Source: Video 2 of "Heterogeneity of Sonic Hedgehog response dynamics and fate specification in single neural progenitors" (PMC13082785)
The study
The authors film live zebrafish embryos by confocal microscopy, track single neural progenitors by hand, and measure in each cell a reporter of Shh response and a reporter of cell fate over time.

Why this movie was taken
It is an example of one single-cell track. The embryo carries ptch2:kaede (reports Shh response; Kaede is converted from green to red by the 405 laser during imaging) and mnx1:gfp (a fate reporter). It was also injected in one blastomere at the 8- to 16-cell stage with mRNA for a membrane EBFP2, so labeling is mosaic. The paper gives no color key; the red cell outlines look like the membrane label, and which reporter is green and which blue is not stated. Upper panel: top view; lower panel: cross-section. Both are single slices re-cut at each time point to pass through the tracked cell, marked by a white dot, so the plane can change between frames. Stacks were typically 6 min apart. Clock hh:mm, 10:06 to 16:00, apparently hours post fertilization. Scale bar 10 µm according to the caption.

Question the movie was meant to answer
Where does the marked cell go, and how do the reporter signals in it change over time?

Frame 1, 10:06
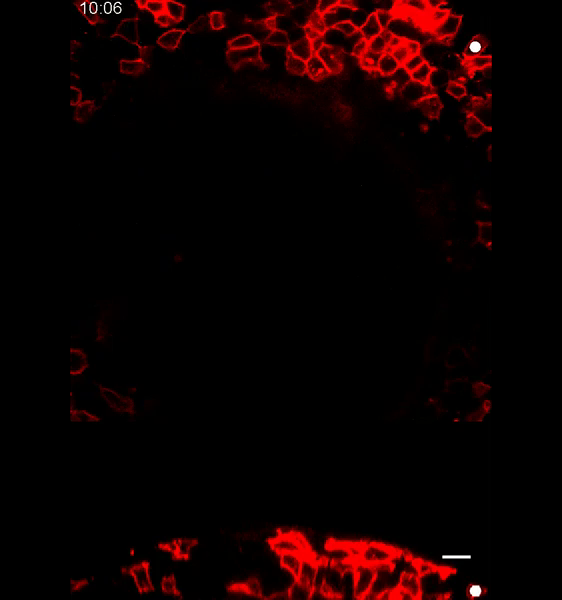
The embryo is probably finishing gastrulation, with its neural progenitors still in an open neural plate. In zebrafish, this sheet converges on the midline and infolds into a solid keel and rod before a lumen opens, so medial cells generally end up ventral. Shh from the notochord, and later the floor plate, binds Patched and relieves its inhibition of Smoothened, allowing Gli activators to switch on targets. One target, ptch2, encodes a receptor that also dampens the pathway, so ptch2:kaede reports response. The mnx1:gfp reporter marks mainly motor neuron fate, though some ventral interneurons can express it. Following both in one cell tests how Shh response over time relates to the fate chosen.

For now, only the membrane label is evident: it outlines a mosaic of packed, polygonal cells that in cross-section stand upright beneath a domed surface, as expected of a plate. Unlabelled areas may hold unmarked cells or lie outside the tissue. The tracked cell lies deep at the edge of the imaged region; the midline cannot be identified, so its distance from the Shh source is unknown. Neither reporter is detectable in it, although the dot hides much of the cell. Signaling could already have begun, because Kaede must be transcribed, translated and matured before it glows.

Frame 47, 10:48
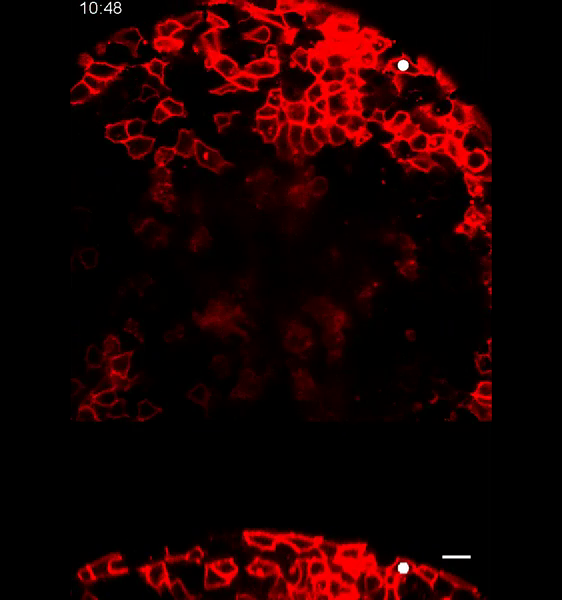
The tracked progenitor is carried toward the crest of the domed tissue, probably as part of the neural plate's convergence on the midline. It travels about 25 µm (if the scale bar is 10 µm) in 42 minutes and climbs about 8 µm. The bright cluster ahead of it shifts a similar distance, so their spacing barely changes. The cell is therefore moving with its neighbours rather than migrating through them, as in other zebrafish plates, where neural cells and the mesoderm beneath them advance together at matched speed (PMC4022452). Labelled cells on the opposite flank move about 5 µm the other way, so drift alone cannot explain the inward motion. Shifts along the body axis are shared more widely and may include displacement of the embryo. The midline itself is still not identifiable.

The extra outlines toward the centre do not show that tissue is filling in, because the slice follows the cell to a shallower level of the dome. The cell now lies just under the sloping surface, so calling it "deep" earlier mainly described its position on the curved flank.

Neither reporter is detectable in it yet. Any Shh response so far is too weak or too recent to have produced visible Kaede.

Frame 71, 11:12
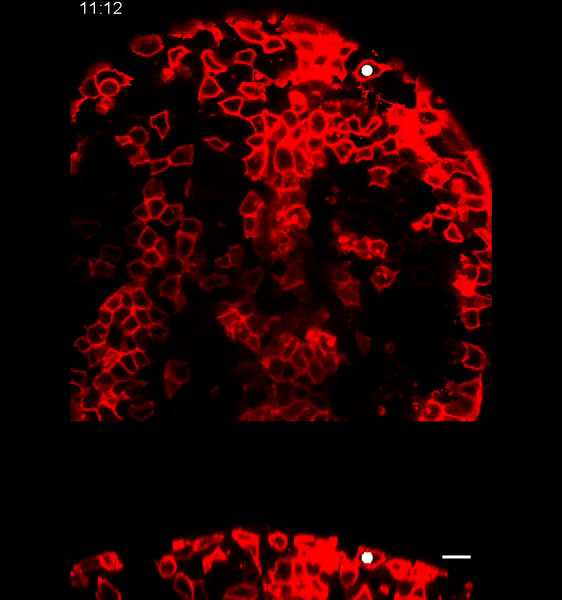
The tracked progenitor keeps converging with its neighbours, covering about 13 µm in 24 minutes, close to its earlier pace, and rising about 4 µm toward the crest. The bright cluster ahead moves the same way and stays beside it, so the cell still seems to be carried by tissue rearrangement. Labelled cells on the opposite flank do not share this shift, which makes drift of the whole embryo less likely to explain all the movement.

Fine, membrane-labelled threads and specks now lie in the unlabelled region next to the tracked cell. They may be thin protrusions between unmarked cells; in zebrafish, converging neural plate cells use such protrusions to pull on neighbours. They could also be grazing cuts through membranes, so they do not prove active crawling. The slice is again shallower, which probably explains the newly outlined central cells.

Neither reporter is detectable in the tracked cell, so substantial movement precedes any visible Shh response.

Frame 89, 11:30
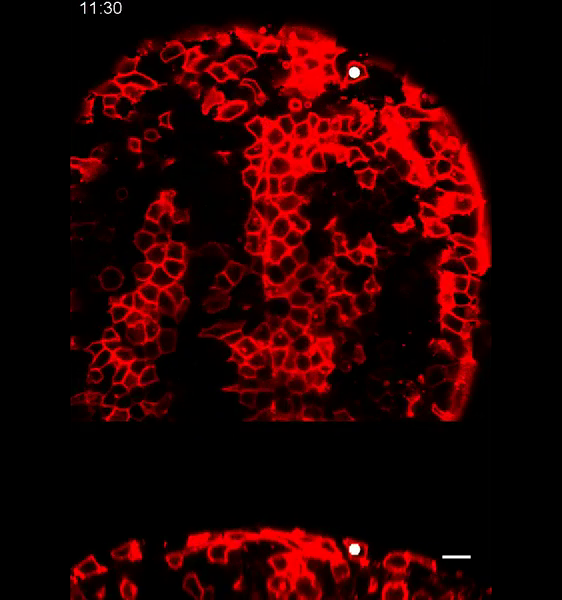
The tracked progenitor is still moving toward the crest, but at about half its earlier pace: roughly 4 µm in 18 minutes, while rising about 3 µm. The bright cluster ahead shifts by a similar amount and stays next to it, so the local tissue has probably slowed as a group. Whether this is a lasting change, such as tighter packing resisting further convergence, or an ordinary fluctuation cannot be judged over so few stacks.

The cell's pointed outer end is no longer visible, and its outline is more compact. It may have withdrawn a protrusion, or the shallower slice may miss it. The fine threads beside it have also largely left the plane, so they remain weak evidence for crawling.

The labelled central cells now form a continuous column, probably because the slice meets them at a shallower level. Its straight edge could mark the midline, though this is only a guess.

Neither reporter is detectable in the cell, so any Shh response remains below visible Kaede levels.

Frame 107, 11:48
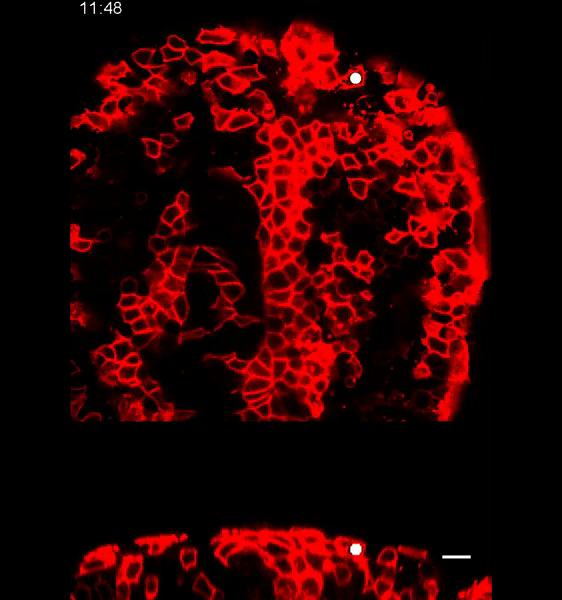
The tracked progenitor has almost stopped converging. It shifts only about 2 µm in 18 minutes, along the body axis with its neighbours rather than toward the crest, and keeps its depth. The bright cluster still adjoins it and is equally still, so the pause is shared locally. Tissue farther out has not paused: labelled cells on both flanks keep drawing inward, by about 2 µm on this side and 5 µm on the other. The plate is therefore still narrowing while its medial part holds, and crowding nearer the crest is one possible brake.

Beneath the crest, labelled cells are elongated and lean inward toward a deep central group, consistent with the plate starting to infold into a keel, though the re-cut section could contribute. In the top view, the central column keeps its straight edge. That persistence favours a real tissue boundary, but whether it is the midline remains unclear. Beside it, elongated cells now outline an arc around an unlabelled area, perhaps the border of another tissue.

Neither reporter is detectable in the tracked cell, so visible Kaede still lags behind nearly two hours of tracking.

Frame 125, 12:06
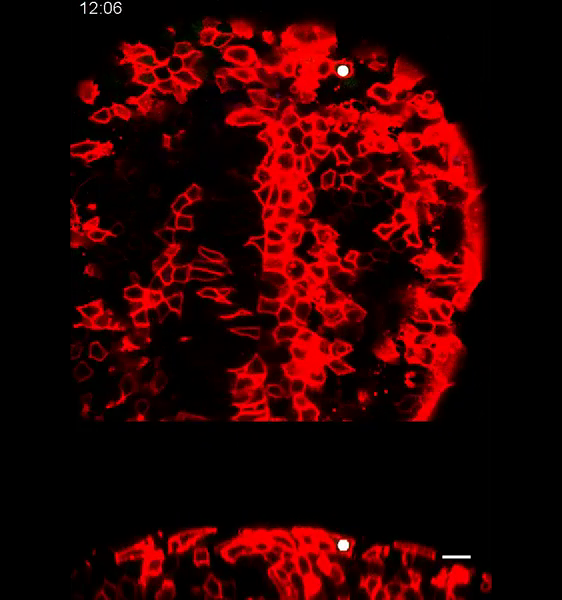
The tracked progenitor resumes converging, so its pause was temporary. It moves about 4–5 µm toward the crest and rises about 1.5 µm, with most of the shift in the first six minutes, then a pause, then a smaller step. The bright cluster ahead advances only about 2–3 µm, so the tracked cell begins to close the gap. This weakens the idea that the two are always carried as a unit, and suggests local packing or neighbour rearrangement. Labelled cells on both flanks draw inward by about 4–5 µm, so the plate narrows from both sides.

On the far side of the central column, the former arc now reads as separate cells elongated across the embryo's axis. That makes my "border of another tissue" guess less likely: they could be intercalating cells, possibly of the future notochord, although the shallower slice contributes.

A very faint second signal appears beside the tracked cell and on the opposite flank. It may be early reporter expression in unlabelled cells, but it is near background and cannot yet be assigned to the tracked cell or to either reporter.

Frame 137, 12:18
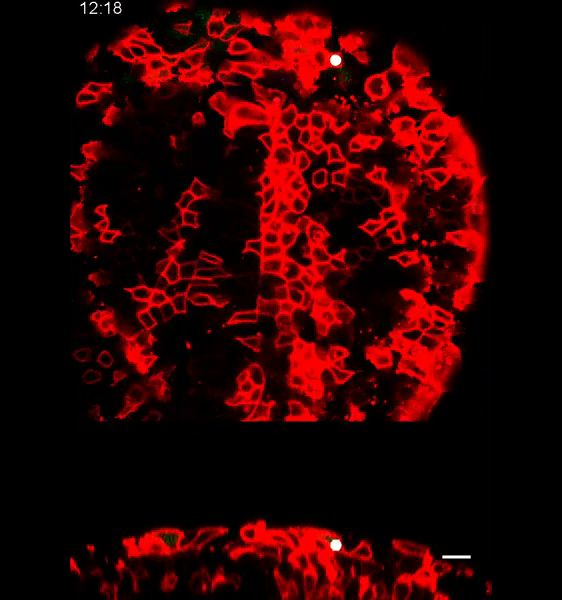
The tracked progenitor moves steadily, now more along the body axis (about 4 µm) than toward the midline (about 2–3 µm), and keeps its depth. Nearby tissue shifts about 2 µm along the axis too, so part of this is shared displacement. Axial lengthening is a less secure reading: in the zebrafish hindbrain plate at about this age, convergence was not accompanied by anteroposterior elongation (PMC12509490).

The wider tissue is converging from both sides: labelled cells on the two flanks shift about 2 µm toward the central column, whose straight edge stays in place. This opposed movement cannot be whole-embryo drift. The edge may be the side of an axial tissue rather than the midline, since thin cells lying across the axis border it. Beneath the crest, cells remain elongated and inclined inward, consistent with continued infolding.

The second signal is clearer but still weak. It marks unlabelled tissue beside the tracked cell and a cell on the opposite flank, and in section it also touches the tracked cell's medial edge. That rim is now several times brighter in this signal than membrane-labelled tissue elsewhere, so the tracked cell may be switching on its first reporter. Which reporter it is cannot yet be said.

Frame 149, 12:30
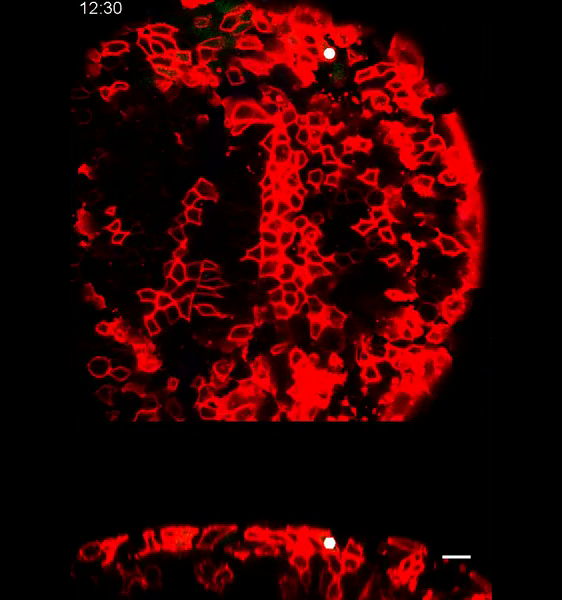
The tracked progenitor keeps converging but in a step: it moves about 2 µm toward the midline and 2 µm along the body axis, mostly in the first six minutes, then nearly stalls. Uneven progress now recurs. Neighbour exchange in crowded tissue could cause it, and so could pulsed contraction: in other zebrafish plates, cells tug on one another with oscillatory contractions as they converge (PMC12509490). Sampling every six minutes cannot separate these. Labelled cells on both flanks draw inward by about 3 µm while the column's straight edge holds its place, so bilateral convergence continues. The column's altered far end is hard to interpret, because the slice is slightly shallower.

The weak second signal persists in the tissue beside the tracked cell and shifts inward with it by a similar amount, so it belongs to cells moving with this tissue rather than to fixed background. In section, a faint oblique streak of the same signal shows on both sides of the dot, tilted as an elongated cell would be. The tracked cell itself has therefore possibly begun to express this reporter, though the streak is only just above background.

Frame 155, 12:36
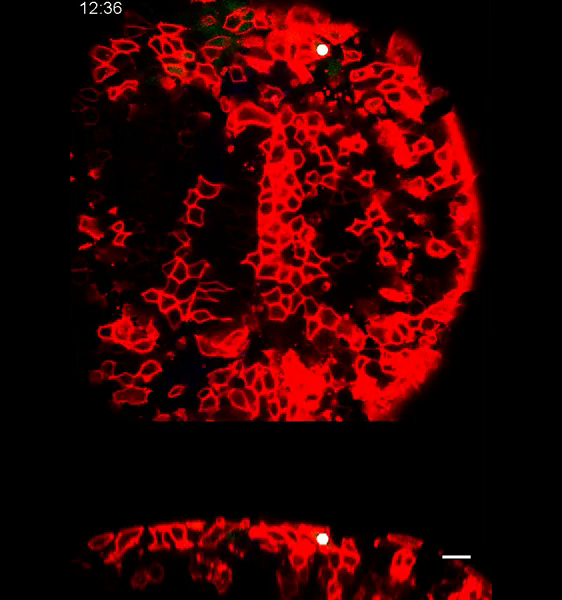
The tracked progenitor makes another small inward step, about 2.5 µm toward the midline and 1.5 µm along the body axis, and rises about 1.5 µm as it climbs the dome. Not all of this is convergence: the central column's straight edge, which until now held its place, shifts about 1 µm the same way, so the cell's gain is probably only 1–1.5 µm. Labelled cells across the column still move the opposite way, toward it, so the plate itself keeps narrowing, probably by neighbour exchange.

The second signal now reads as the tracked cell's own. In section it forms a slanting streak centred on the cell, about three times brighter than in membrane-labelled tissue elsewhere, and it has kept this place as the cell moved. The neighbouring patch moves inward only about half as far, so it marks separate cells.

A third signal becomes just visible near this end of the column and as a faint strip along the far side of an unlabelled axial band, away from the tracked cell. The newly outlined cells toward the far end of the column mostly reflect the shallower slice.

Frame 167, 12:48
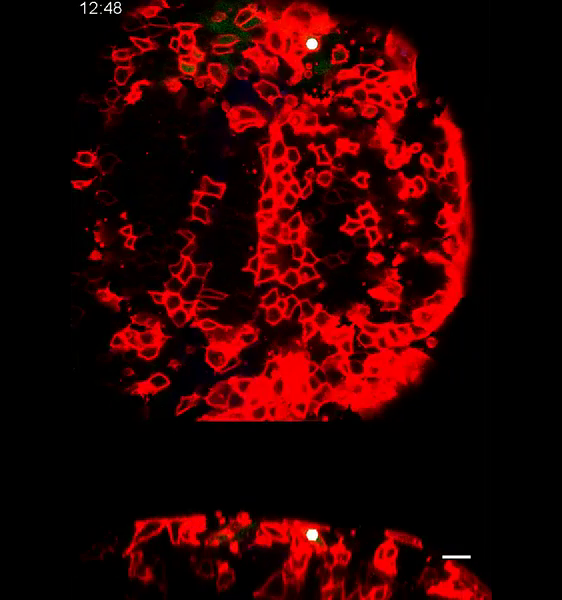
The tracked progenitor advances in two similar steps, about 3.5 µm toward the midline and 2 µm along the body axis in twelve minutes, rising about 1.5 µm. This is slightly slower than its previous step. The central column's straight edge is almost stationary this time, so nearly all of the inward movement is real convergence. Labelled cells on both flanks also draw inward by about 3 µm, as expected of a narrowing plate. The far flank's outer border retreats further, but a shallower cut through a dome would do that too. The same shift in plane probably explains a rounded flank cell that closes over and vanishes, so I would not call it division or death.

The second signal strengthens in the tracked cell: its slanting streak in section is now about five times brighter than in membrane-labelled tissue elsewhere. The neighbouring patch keeps pace with the cell.

The third signal is clearer in unlabelled tissue at the near end of the column, with a faint strip along the far edge of the dark axial band. It is probably early reporter expression beside an axial structure, and it is absent from the tracked cell.

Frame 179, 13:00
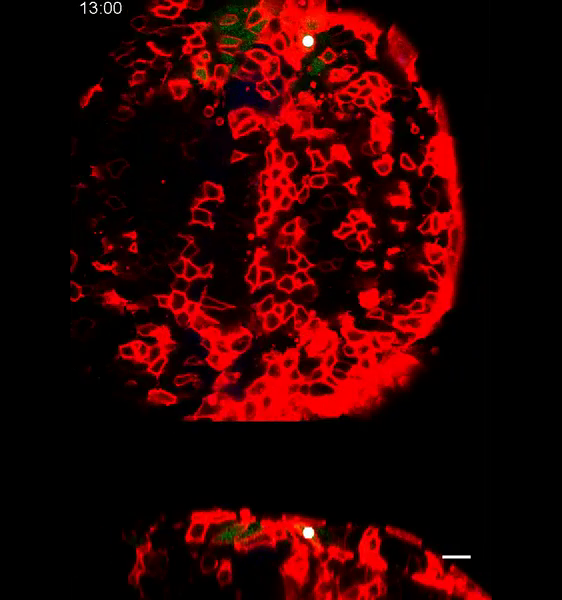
The clearest change is in the reporters: the second signal strengthens in and around the tracked progenitor. It forms a slanting streak through the cell in section and occupies patches on both sides of the midline region. The third signal also strengthens, in a patch between these and as a strip along the far edge of the dark axial band, so steady autofluorescence is unlikely. The pattern suggests which reporter is which. In the study's companion embryos, Kaede fills ventral neural tissue and borders a dark notochord, while the fate reporters are confined to the neural tissue. The third signal is therefore probably ptch2:kaede and the second mnx1:gfp. If so, the tracked cell has begun to express the fate reporter while its Kaede is still undetectable, which could mean a weak Shh response or simply slower Kaede detection.

The tracked cell moves about 1.5 µm inward, roughly two-thirds of it in the first six minutes, and about 2 µm along the axis before slipping back nearly half. Cells on its flank farther along the axis move inward about 3–4 µm, so the plate keeps narrowing. The column's straight edge breaks midway, perhaps from a changed slice.

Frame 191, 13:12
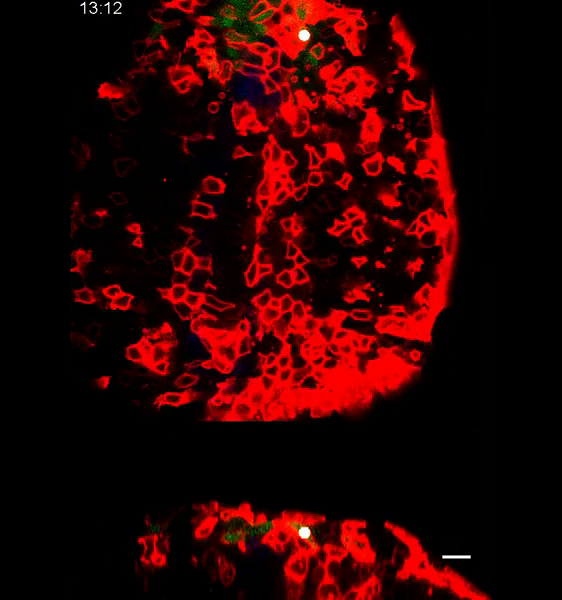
The probable ptch2:kaede signal becomes clearer, growing into a defined patch between the two flanking areas of the second signal, so Kaede is probably accumulating medially. In section it sits deeper than the second signal, where ventral neural cells closest to the Shh source would lie. Its strip continues along the far side of the dark axial band. The second signal, probably mnx1:gfp, brightens further in the tracked cell, as a slanting streak through it. It also appears faintly about 40 µm out on the opposite flank. So wide a spread, so early, means that mnx1:gfp here cannot yet be read as commitment to motor neuron fate.

The tracked progenitor moves about 1–1.5 µm inward in the first six minutes, then stalls mediolaterally; it shifts about 2 µm along the axis at constant depth. Cells on its flank still draw inward by about 2–4 µm, while the opposite flank gains only about 1.5 µm and shifts as much along the axis, making convergence look uneven. The central column's straight edge is continuous again, so its earlier break was probably a slice effect.

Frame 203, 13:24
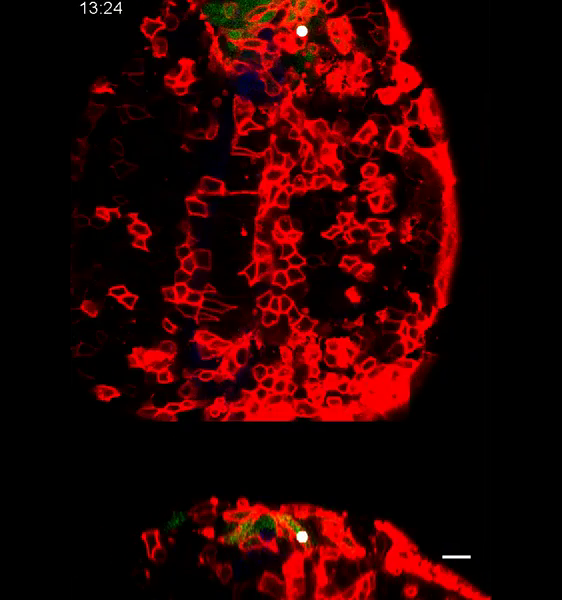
The tracked progenitor begins to go deeper after hours of climbing or holding level. It moves about 1 µm inward and 1.5 µm along the axis, nearly all in the first six minutes, then sinks roughly 1.5 µm as inward progress stalls. More tissue now lies above it in section, as expected if the plate is infolding, though one step and a re-cut plane make this tentative.

The second signal, probably mnx1:gfp, now forms an arch over the midline region. The tracked cell forms one end of it: a slender, membrane-labelled, signal-positive streak runs from the arch down and outward to the dot. Cells from the plate's edge thus appear to be joining the infolding mass as thin, tilted cells.

A cell-sized spot of the third signal nestles under the arch, and fainter third signal lies deeper and along the axis beside an unlabelled strip crossed by elongated cells. That strip is probably notochord, so the column's straight edge is its side rather than the midline. Signal beside this Shh source, with little in the strip itself, fits ptch2:kaede. None is evident in the tracked cell.

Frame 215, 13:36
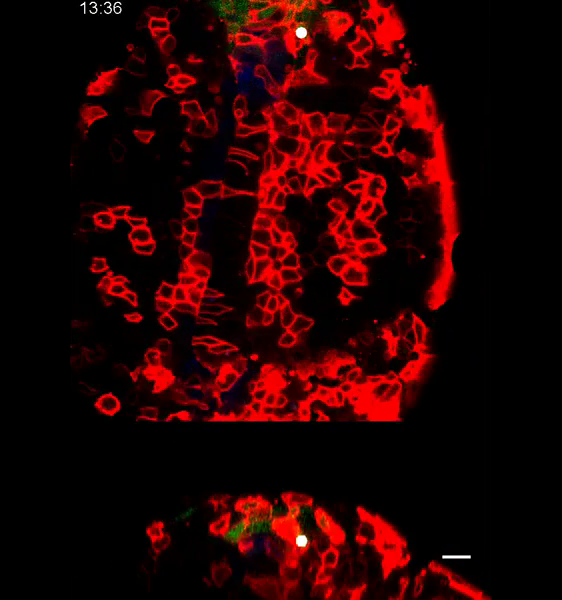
The tracked progenitor keeps sinking, so its descent was not a one-stack artefact. It drops about 1.5 µm in two equal steps, while inward movement nearly stops and its small axial shift reverses. Trading convergence for depth is what infolding of the plate into a keel should produce.

The deeper slice meets a strip bordered on both sides by straight columns of cells and crossed by thin, transverse cells. This strengthens the notochord reading, since zebrafish notochord cells stack this way, and makes the column's straight edge a tissue boundary rather than the midline.

The third signal runs along the far border of this strip and beneath the second-signal arch, leaving the strip's interior dark. That favours ptch2:kaede: cells flanking the notochord and ventral neural cells would both be responding to Shh, whereas the notochord itself is not. The arch is then probably mnx1:gfp in overlying neural cells. The tracked cell remains within it as a thin signal-positive streak. Another positive cell, lacking the membrane label, now lies above and lateral to it.

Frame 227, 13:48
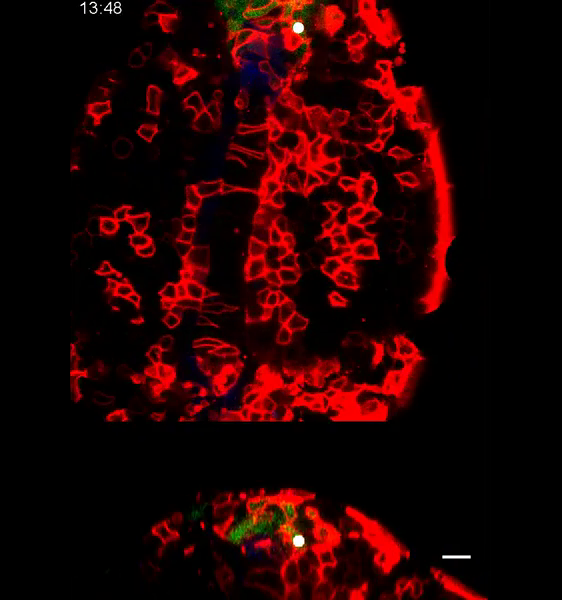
The second signal, probably mnx1:gfp, is strengthening around the tracked progenitor. In section, the arch is now a more continuous band, and a slender membrane-labelled cell carrying the signal reaches down from near the surface and ends at the dot, on its lower side as well as its medial edge. In the top view the signal borders the dot on several sides. The tracked cell is thus most simply read as this elongated, reporter-positive cell, although neighbours now crowd it. The third signal stays beneath the arch and beside the presumed notochord, as a Shh response should, and is not evident in the tracked cell. Any Shh response there remains below visible Kaede.

The cell moves about 1 µm inward in the first six minutes while shifting 3 µm along the axis and rising slightly, then reverses about half the axial shift and sinks back. It ends at the same depth, so the descent I called persistent has paused. Both flanks still draw inward by about 1–2.5 µm while the column's straight edge holds still, so convergence continues as local infolding stalls.

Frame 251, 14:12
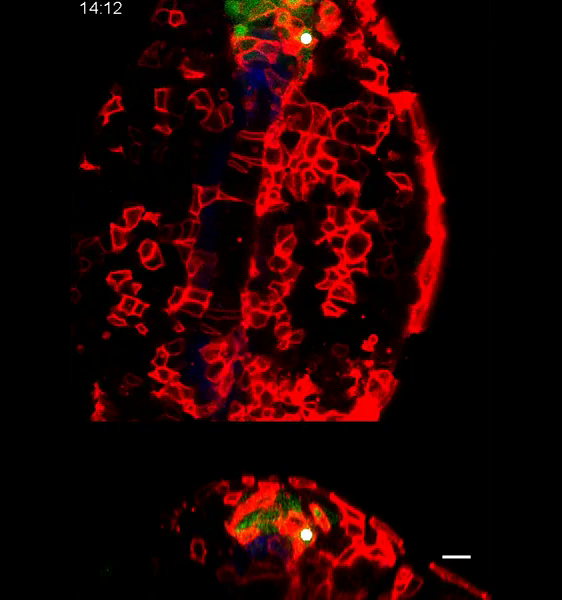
The neural plate is thickening into a keel around the tracked progenitor. The cell ends about 3 µm farther to its own side. The keel's opposite border shifts about 1.5–2.5 µm the same way while the notochord hardly moves, so the cell has mostly swung with the keel rather than reversing its convergence. After sinking slightly until 14:00, it rises about 3 µm; the crest rises about 5 µm over the whole interval, leaving the cell deeper within the tissue, though the re-cut section contributes. Both flanks still draw inward, and labelled cells in the arch now form a compact stack, elongated and slanting across the midline.

The second signal, probably mnx1:gfp, strengthens in the membrane-labelled tissue immediately around the dot and in a slender cell above and lateral to it. Positive cells now surround the tracked cell, so its own level is harder to separate from theirs. The third signal, probably ptch2:kaede, remains ventral, beneath the arch and beside the notochord, and is not evident in the tracked cell.

One deep flank cell rounds up by 14:12, possibly entering mitosis.

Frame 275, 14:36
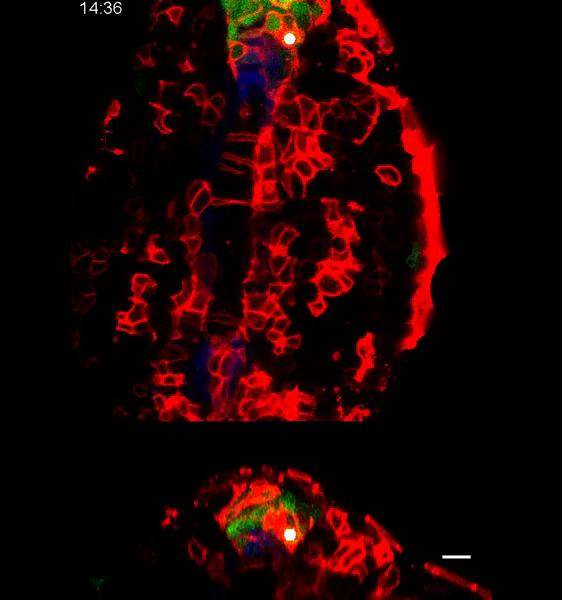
The tracked progenitor resumes its approach to the midline, ending about 6 µm farther inward, with the largest step after 14:30. The keel's opposite border moves the same way by only about 2–3 µm and the presumed notochord edge by about 2 µm, so part of this is passive carriage and part is narrowing of the forming keel. The cell holds its absolute depth while the crest rises another 3 µm or so. It is therefore being buried as the keel thickens above it, rather than sinking itself, although the slice is re-cut.

The second signal brightens and now fills individual cells, several lacking the membrane label. If it is mnx1:gfp, the fate reporter is accumulating across nearly the whole depth of the keel, far more broadly than motor neurons would. It mixes with the membrane label in a rounded profile enclosing the dot around 14:24–14:30, consistent with the tracked cell continuing to express it. The third signal, probably ptch2:kaede, stays ventral below the arch and is not evident in the tracked cell.

